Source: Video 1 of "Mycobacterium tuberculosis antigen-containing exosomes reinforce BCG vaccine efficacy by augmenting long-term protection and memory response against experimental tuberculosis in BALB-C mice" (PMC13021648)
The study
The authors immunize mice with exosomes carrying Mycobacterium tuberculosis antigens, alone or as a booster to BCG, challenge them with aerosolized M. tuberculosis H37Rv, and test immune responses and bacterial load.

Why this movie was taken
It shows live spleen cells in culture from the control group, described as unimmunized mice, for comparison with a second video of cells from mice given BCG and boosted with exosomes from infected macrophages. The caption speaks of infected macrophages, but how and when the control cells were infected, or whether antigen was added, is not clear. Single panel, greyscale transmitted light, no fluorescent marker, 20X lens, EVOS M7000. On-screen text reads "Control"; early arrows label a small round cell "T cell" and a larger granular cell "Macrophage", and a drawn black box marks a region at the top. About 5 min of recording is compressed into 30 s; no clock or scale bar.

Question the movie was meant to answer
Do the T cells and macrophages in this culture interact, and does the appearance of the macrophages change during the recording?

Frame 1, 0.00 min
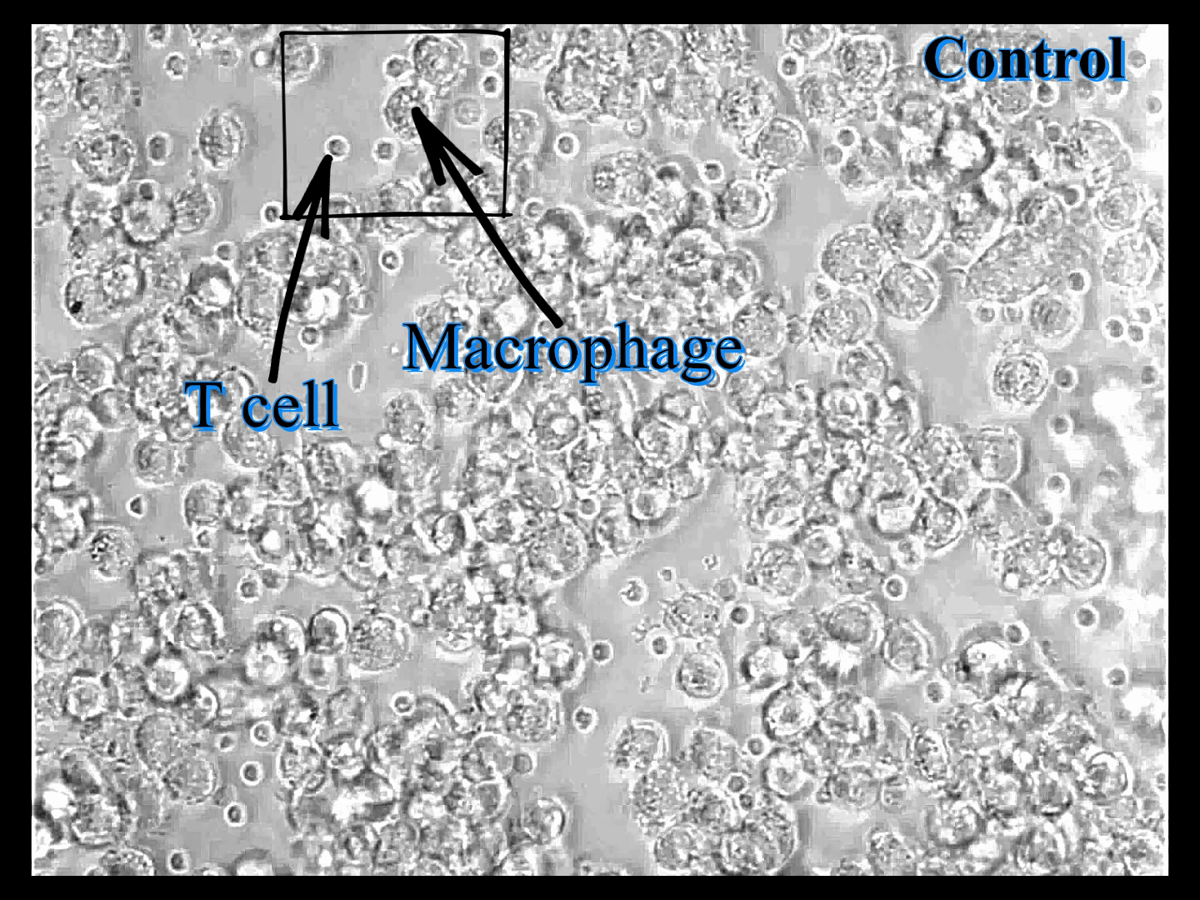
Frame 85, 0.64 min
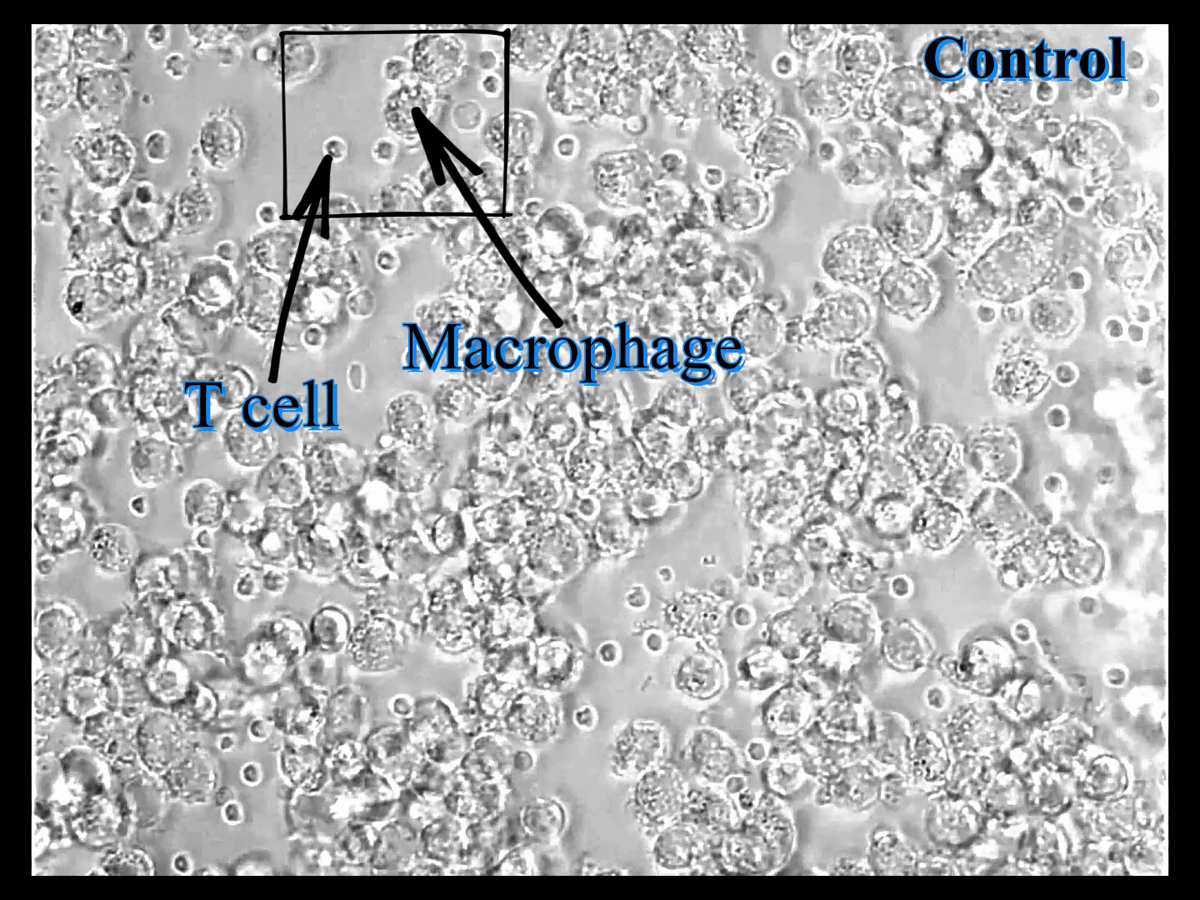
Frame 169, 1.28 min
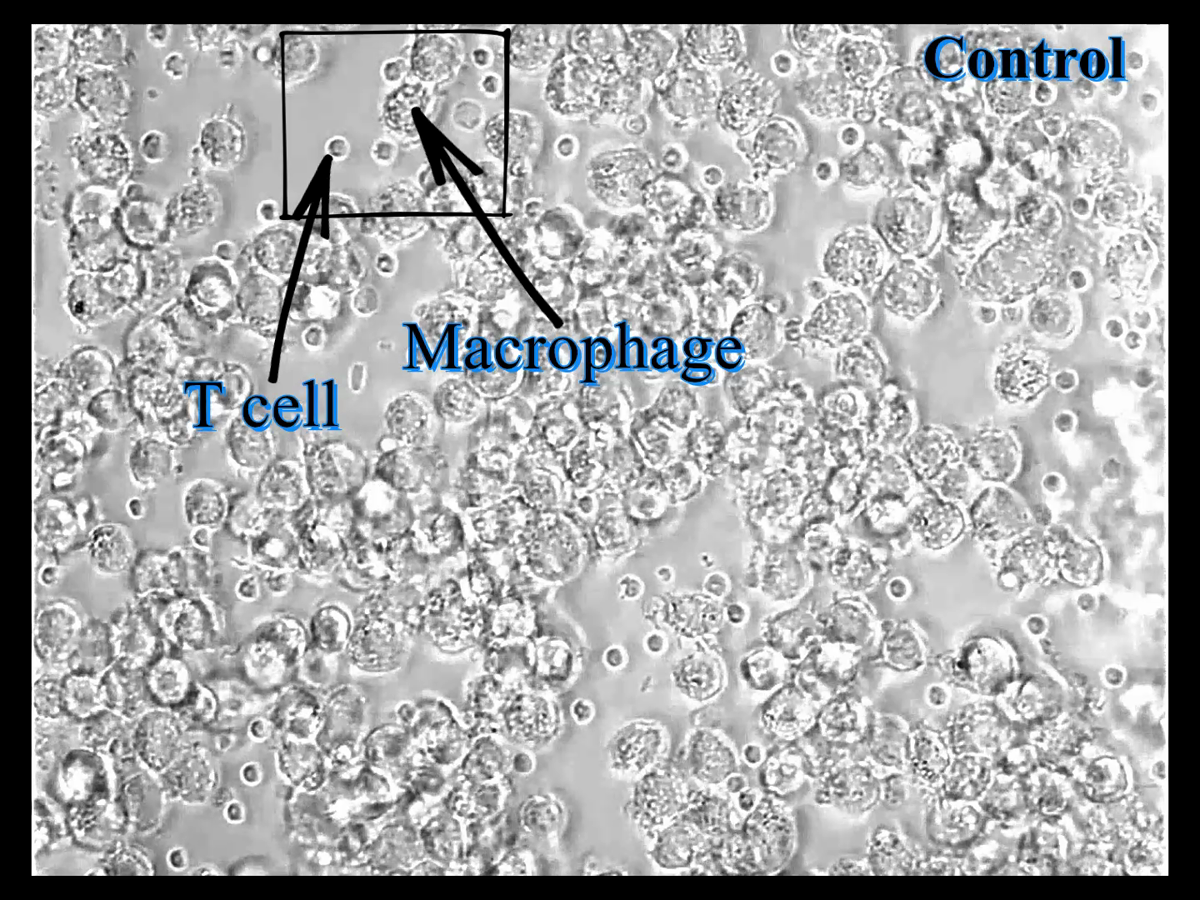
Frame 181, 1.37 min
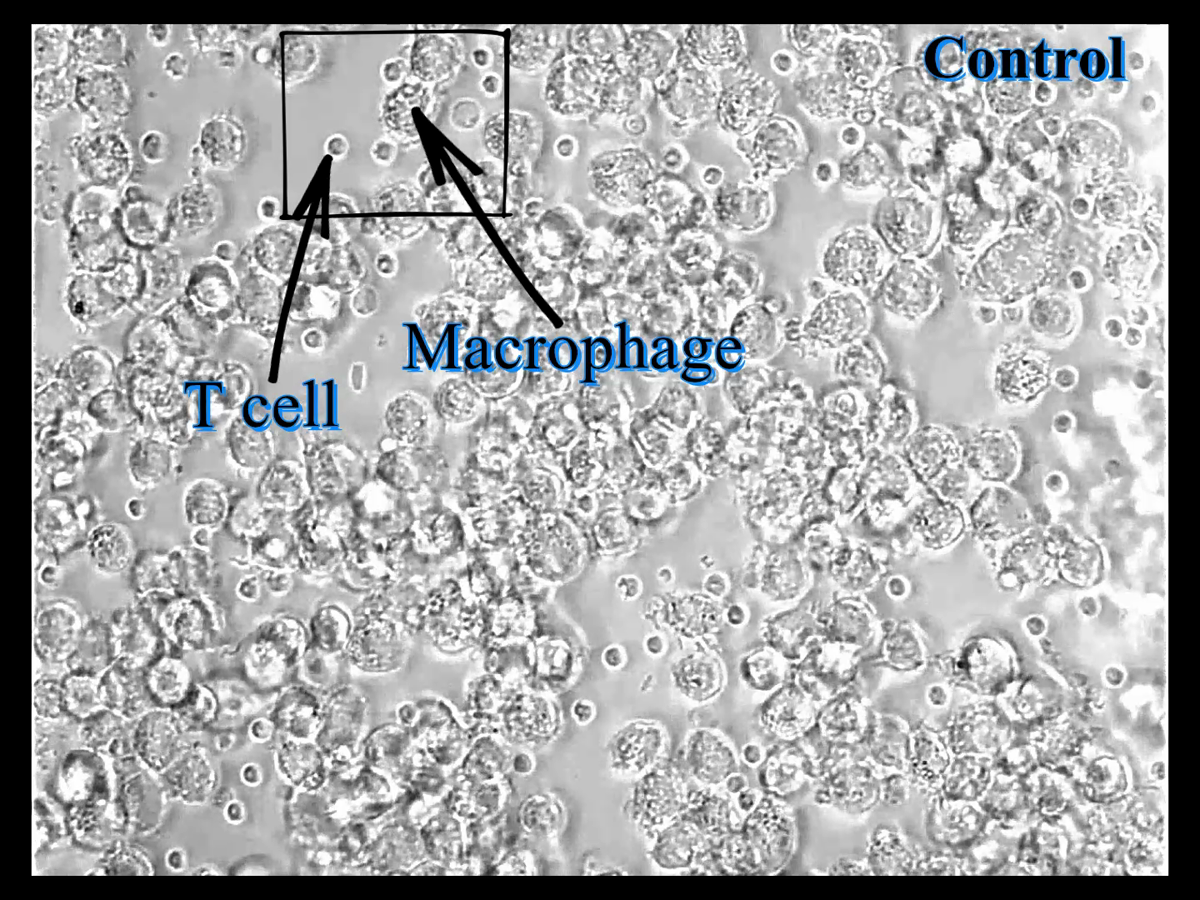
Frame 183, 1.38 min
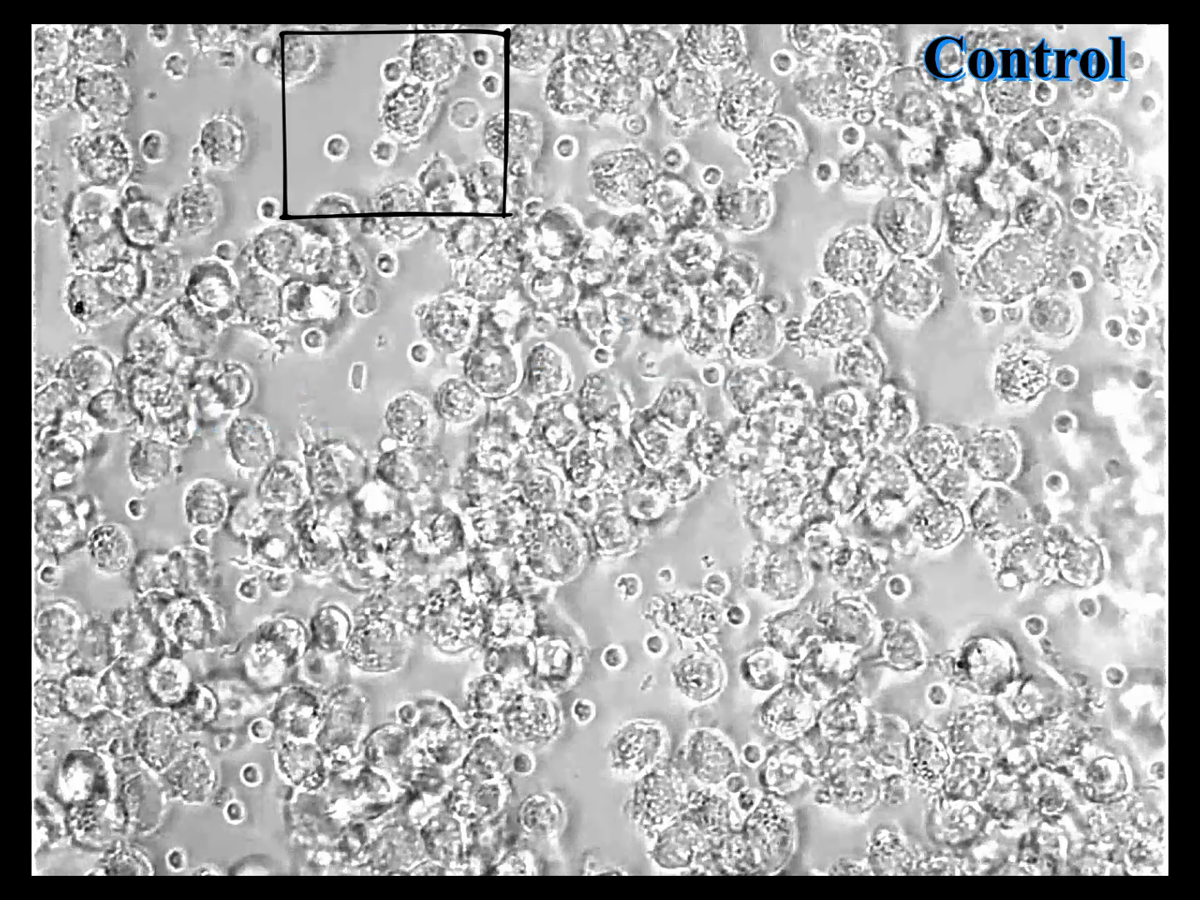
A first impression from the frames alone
A rod-like profile about as long as the small cells are wide suggests some 'T cells' could be erythrocytes. Frames: a smooth, narrow, capsule-like outline stands alone in the medium for the whole movie, about as long as a small ring is wide and roughly half as wide as it is long, and it tilts slightly late on. Nearby small cells are uniform rings with a distinct centre, and they stay round and tailless. Knowledge: an erythrocyte is a ring with a dimple face-on and a short rod edge-on, mouse erythrocytes and resting lymphocytes are close in size, and spleen suspensions keep red cells if lysis is incomplete. Inference: some small round cells may be red cells. That would explain the lack of crawling, flattening or synapse formation without any immunological cause, and would weaken a control-versus-immunized comparison. The rod could instead be debris or an elongated cell.

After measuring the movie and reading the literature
Lone rod is longer than nearby cells
A single small rod stays in place throughout the movie, but it is about a third longer than each of the 25 round cells measured near and around it, so it is poor evidence that the cells labelled T cells are red blood cells seen from another side, a question only staining could settle.

In this control movie small round cells, labelled as T cells, lie among large granular cells labelled as macrophages. The first reader saw a lone rod in the open medium and asked whether it might be a red blood cell on its side, so that some 'T cells' could be red cells seen face-on. No stain or scale bar exists, so cell identity is untested here and cannot be tested from the file.

The rod is real. It is present in 330 of 330 decoded frames, through the disappearance of the drawn arrows, and leans by roughly 15 degrees late on. It was the only smooth capsule found by a shape search in four frames. None was found in the companion movie, but pasted test rods were recovered there in only 10 of 16 trials at full contrast and 2 of 16 at half, so that absence is weak.

The key comparison fails. A disc on its edge should be no longer than it is wide when flat. The 25 measured rings are 21.4-21.5 px across with a 3.3-3.4% spread; the rod is 29 px long, 1.35 times a ring by halo and 1.54 times by inner edge. By median, 0 of 25 rings is as long as the rod. The rod is also smoother than 25 of 25 rings and paler than 19 of 21, whereas an edge view should if anything look darker; this last step is inference.

Several measurements are less kind. Single frames overlap (200 of 5,875 as long as the rod, one of them also narrow), and a noisier version of the fit lets 2 of 25 rings overlap. Six of 25 rings are as still as the rod, so stillness proves nothing. There is only one rod.

If rings tipped up, some should become rods. All 79 ring-frames flagged as narrow were viewed; they show round cells with broken halos or one blurred cell, not rods. One ring against a macrophage process becomes a dark wedge, which does not resemble the pale rod and remains ambiguous. Settled discs may simply stay flat, so this is modest evidence.

The rod is therefore most likely debris or one odd-shaped body. Whether red cells are among the rings stays open: the uniform size and the lack of any lysis step found in the text allow it; the mottled, lopsided interiors argue against it. The figures and supplements viewed show no red-cell marker or these cells. Leftover red cells in spleen preparations are a known nuisance. The caution about naming cells by shape is fair, but the rod does not carry it.

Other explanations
1. Edge-on red cell of the same kind as the rings: about 10%. For: capsule shape, and red cells abound in spleen suspensions. Against: longer than 25 of 25 rings, paler than 19 of 21, no ring-to-rod change seen.
2. A red cell of unusual size or shape, with the rings being lymphocytes: about 9%. Not excluded; it says nothing about the rings.
3. Codec or overlay artefact: under 1%. Present in 330 of 330 frames, before and after the arrows vanish, and it turns independently of the drawn box.
Separate question, independent of the rod: some small rings are red cells, roughly 25-35% by judgement, untested. For: 3.3-3.4% diameter spread, no lysis step found in the text. Against: mottled asymmetric interiors. Lack of tumbling is only modest evidence, as settled discs lie flat.

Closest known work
PMC13581057 (opened in passages): optimises red-cell lysis for mouse blood, spleen, lung and marrow; incomplete lysis leaves red cells that obscure lymphocytes. Same: the caution about red cells in spleen preparations. Differs: flow cytometry, no movie, no edge-on cells. It already covers the general point.
PMC8767062 (opened in passages): human red cells in shear flow seen on edge. Same: the edge view of a red cell. Differs: flow-driven, human.
PMC12576105 (not opened): human blood mononuclear cells with or without red-cell lysis.
No paper in checks concerned small cells mislabelled as T cells in splenocyte movies. Left as new: nothing biological.

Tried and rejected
Threshold segmentation of the rod (34 x 21 px) took in the outer halo; replaced by the halo-peak fit. The frame count of rings as long as the rod from the capped fit was dropped after the uncapped rerun. Stillness as evidence for a different object was dropped. High ring aspects turned out to be halo gaps, clutter or, before frame 191, overlay text. Ring at about (708,190) touches a bright macrophage process and becomes a dark wedge at frames 553-633; considered as a disc turning on edge, but it is dark, wedge-shaped and against the large cell, so deformation, overlap or focus change fits better; it stays ambiguous. Micrometre sizes were not used, as there is no scale bar.

